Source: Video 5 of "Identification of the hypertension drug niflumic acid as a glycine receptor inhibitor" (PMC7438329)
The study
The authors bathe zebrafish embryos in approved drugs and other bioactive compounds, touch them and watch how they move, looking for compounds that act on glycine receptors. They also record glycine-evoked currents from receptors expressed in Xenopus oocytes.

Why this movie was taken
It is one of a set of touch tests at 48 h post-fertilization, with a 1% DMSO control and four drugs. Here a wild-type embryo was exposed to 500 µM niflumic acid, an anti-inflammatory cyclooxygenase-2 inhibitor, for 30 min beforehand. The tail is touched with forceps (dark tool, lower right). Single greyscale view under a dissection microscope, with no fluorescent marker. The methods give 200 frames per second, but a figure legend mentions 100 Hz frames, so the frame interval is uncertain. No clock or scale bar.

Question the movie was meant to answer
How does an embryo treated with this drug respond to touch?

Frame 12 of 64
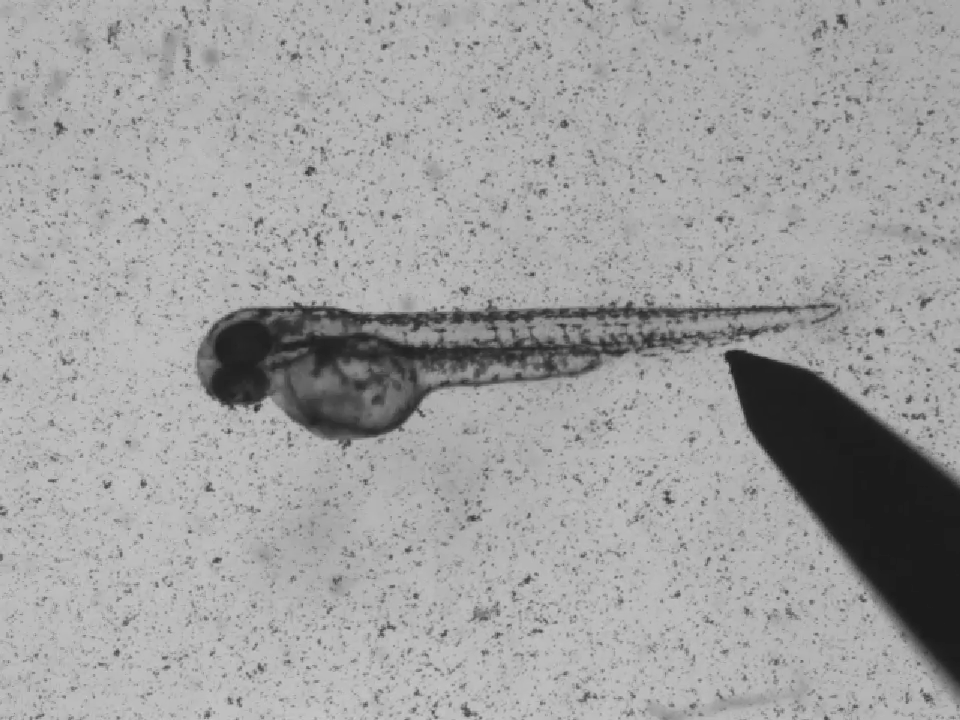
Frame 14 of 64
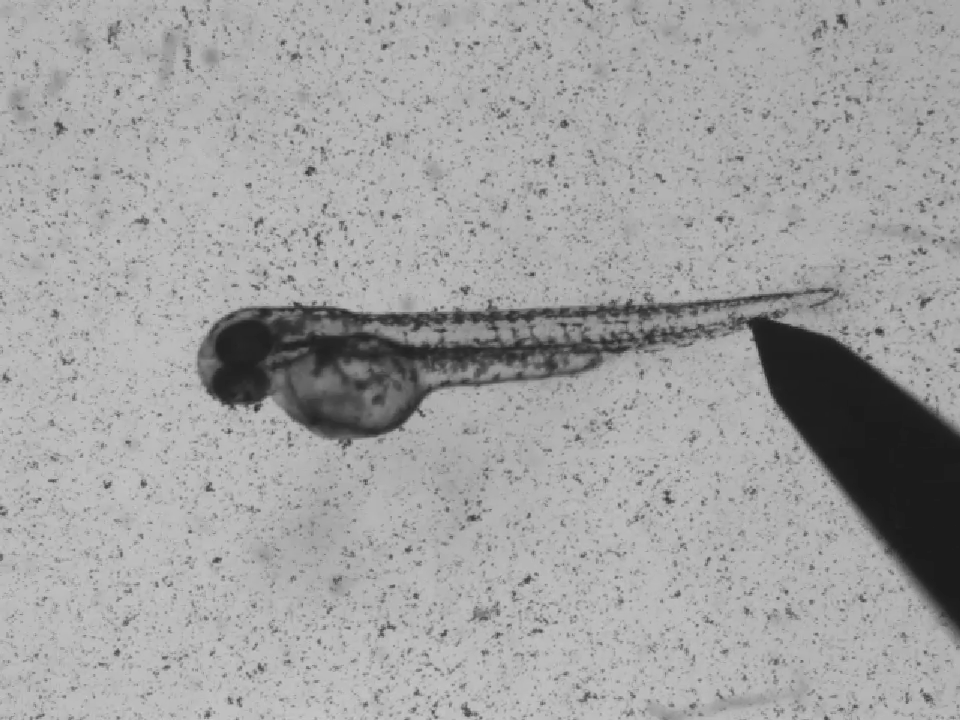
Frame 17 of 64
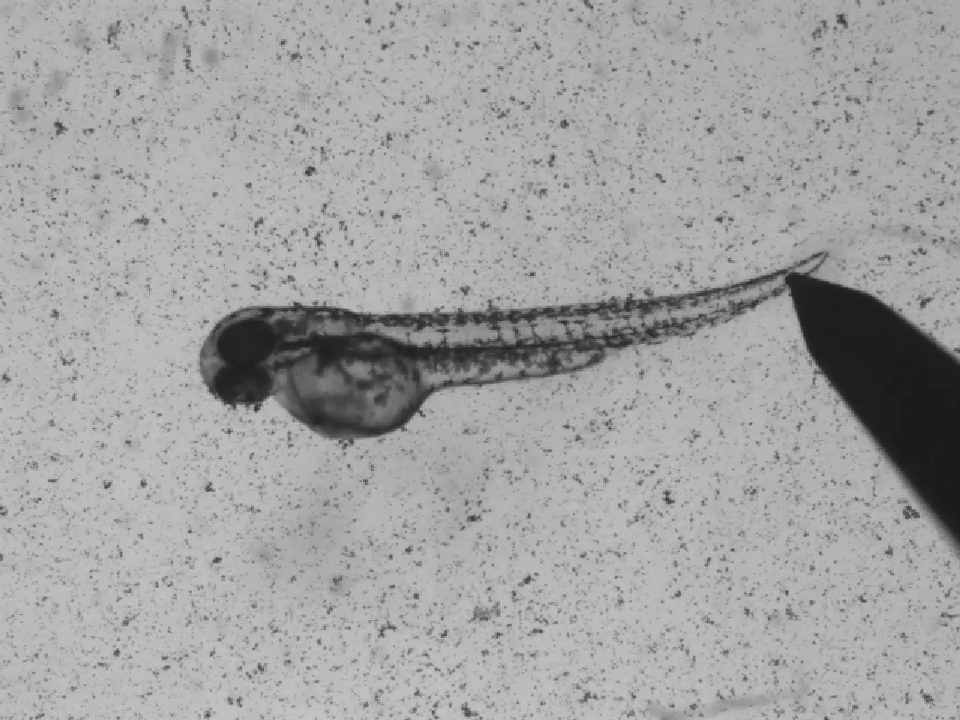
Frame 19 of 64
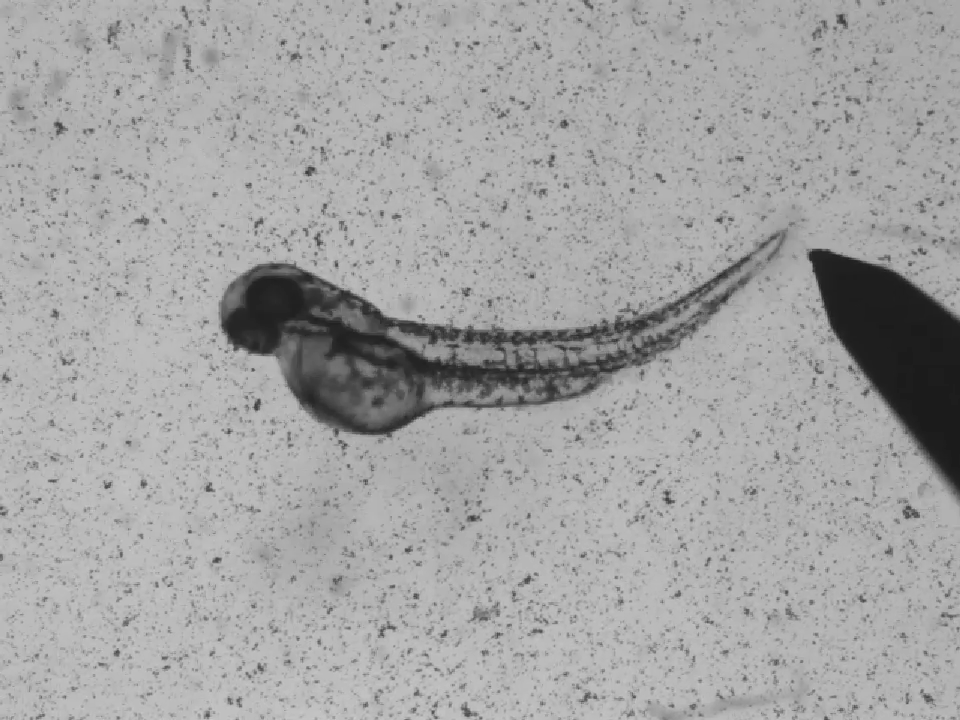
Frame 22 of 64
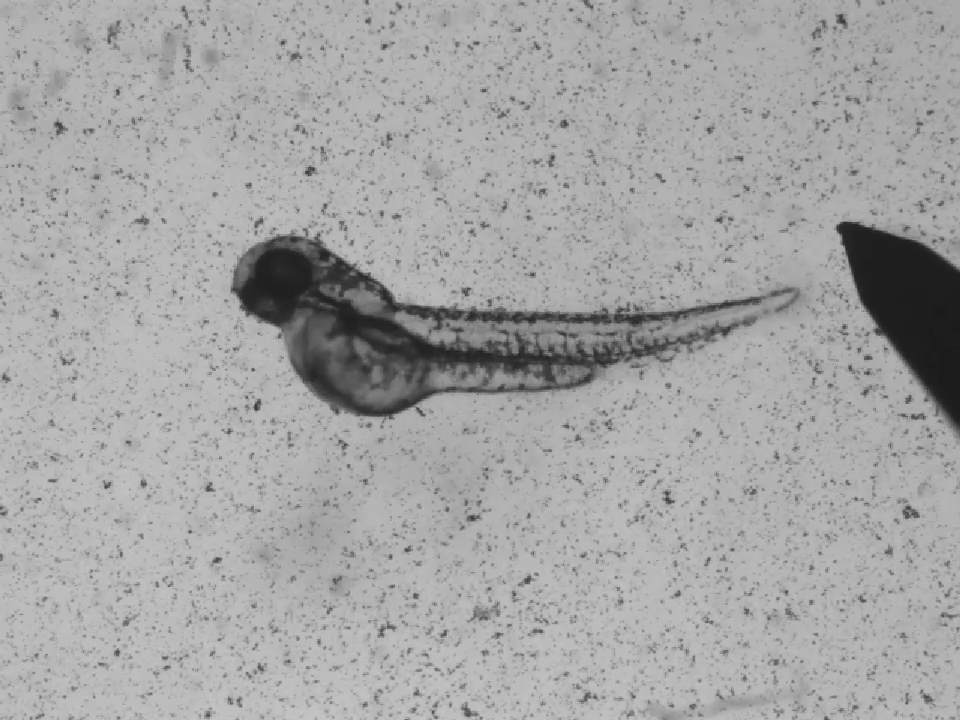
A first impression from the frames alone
Touch evokes an in-plane dorsal arch of head and tail together, not a lateral bend. Frames: at frame 18 the head tips up while the tail curves dorsally and the mid-trunk drops. By frames 19-20 the tail has left the forceps and the arch continues, with the two eyes keeping their offset. Knowledge: one-sided axial contraction gives lateral bends, and crossed glycinergic inhibition normally keeps the sides from contracting together. Inference: left and right muscle are active together, as expected if that inhibition is weak. The head starts moving within about a frame of the tail, so the drive reaches the whole axis rather than only the touched segments. A muscle-level drug effect would look similar.

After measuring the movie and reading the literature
Touched, drug-treated zebrafish embryo arches its back
When its tail is touched, one zebrafish embryo in what is very probably the nifedipine movie lifts head and tail together into a backward arch and shortens instead of swimming off, which the source paper itself reports and shows.

The deciding test is missing: nobody recorded left and right muscle separately in this embryo, and there is one camera. The arch is seen; its cause is inferred.

A touched two-day zebrafish embryo normally bends to one side, then the other, and swims away. Glycine-releasing neurons allow this by silencing one side of the spinal cord while the other contracts. Without that inhibition both sides contract together and the body shortens or arches.

The arch is real in the one embryo filmed. The forceps lift the tail from about frame 12 to 17 while the head stays still. At frame 18 the head jerks upward. By frames 19-20 the tail is free of the tool, and the back sags about 80 px below its chord, against 6-8 px at rest. The eyes keep their offset at frames 18-19, then overlap as the embryo rolls. With the tail straight again at frame 28, the trunk is still about 11% shorter than at frame 64, at similar eye overlap. That favours contraction on both sides over a projected lateral bend.

The other movies support this less fully than a glance suggests. A strong arch appears in two of four drug movies, this one and strychnine; the strychnine arch comes later and with roll. Niflumic acid and picrotoxin arch weakly but shorten. The control reaches a similar depth in one frame, while turning, but then bends the other way and leaves. Depth in one frame is therefore not diagnostic.

The movie label needs correcting. The videos start at Supplementary file2, so this is Video 4, 200 uM nifedipine, and it matches Fig. 1d; the next file matches Fig. 1e.

A spinal cause cannot be separated from a muscle one here. The paper supports glycine-receptor block with oocyte currents, which nifedipine roughly halves near 200 uM. The claim that the head starts within a frame of the tail is weak, because the tool was already moving the tail.

None of this is new. The paper states that nifedipine embryos contracted on both sides and bent dorsally like strychnine embryos, and the video legend says 'dorsal bent of the body upon touch'. Bilateral contraction is also known in the glycine-receptor mutant bandoneon. Only the timing, later roll and lingering head lift were not found in the text and figures I opened, and one embryo gives them little weight.

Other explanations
1. One-sided lateral bend projected from a partly rolled body, about 10%. For: both eyes visible before touch; roll from frame 20; the turning control embryo gives 72 px of sag in one frame. Against: the arch forms in frames 18-19 with eye offset kept; trunk in near-profile; shortening persists with a straight tail; no equal opposite bend follows, only a slow tail droop of about -26 to -30 px near frame 43.
2. Muscle-level cause (slow relaxation, as in accordion mutants, or a calcium-channel effect), about 20%; it also gives bilateral contraction, so it competes on cause, not on form. For: recovery takes tens of frames. Against: a calcium-channel blocker should weaken contraction (inference). Untested here.
3. Forceps push, under 5% for frames 18-20. For: it explains the tail rise in frames 12-17. Against: head still during the push; arch peaks after release.
Head-tail timing: the tail was already displaced by the tool, so its active onset cannot be timed. The claim that drive reaches the whole axis within a frame is plausible, not shown.

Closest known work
PMC7438329 (source, opened) is nearest: same embryo, description and interpretation. Left as new: only my frame-by-frame numbers and the later roll.
PMC4925712 (review, passages opened): bandoneon (glrbb) has abnormal motor output from lost glycinergic inhibition; accordion gives bilateral contraction from muscle. Mutation, not drug; no dorsal arch in the passages read.
PMC6497278 (glra1 knockout, passages opened): describes beo as bilateral trunk contraction; its own mutants bend once and jerk at 7 dpf. Different age, cause and form.
PMC11282723 (gephyrinb, passages opened): fewer synaptic glycine receptors but normal touch response; a contrast case.
The original bandoneon and strychnine papers were not opened.

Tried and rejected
- Eye-peak detector confused ear or yolk pigment with an eye, so its eye separations and its eye-to-tip chords are not relied on; eye-blob shape and hand-read landmarks replace them.
- First masks lost the tail tip (frames 23-27, 30 of), and the a check outline picks up speckles; their lengths are not used.
- Sag in all movies: control frames 11-12 read -62 and -53, with debris and the tool against the body, and are not trusted as bends. The niflumic acid sag changes sign with the low-contrast tail, so only its peak size is used.
- Rejected: repeated frames; forceps push as the whole cause.

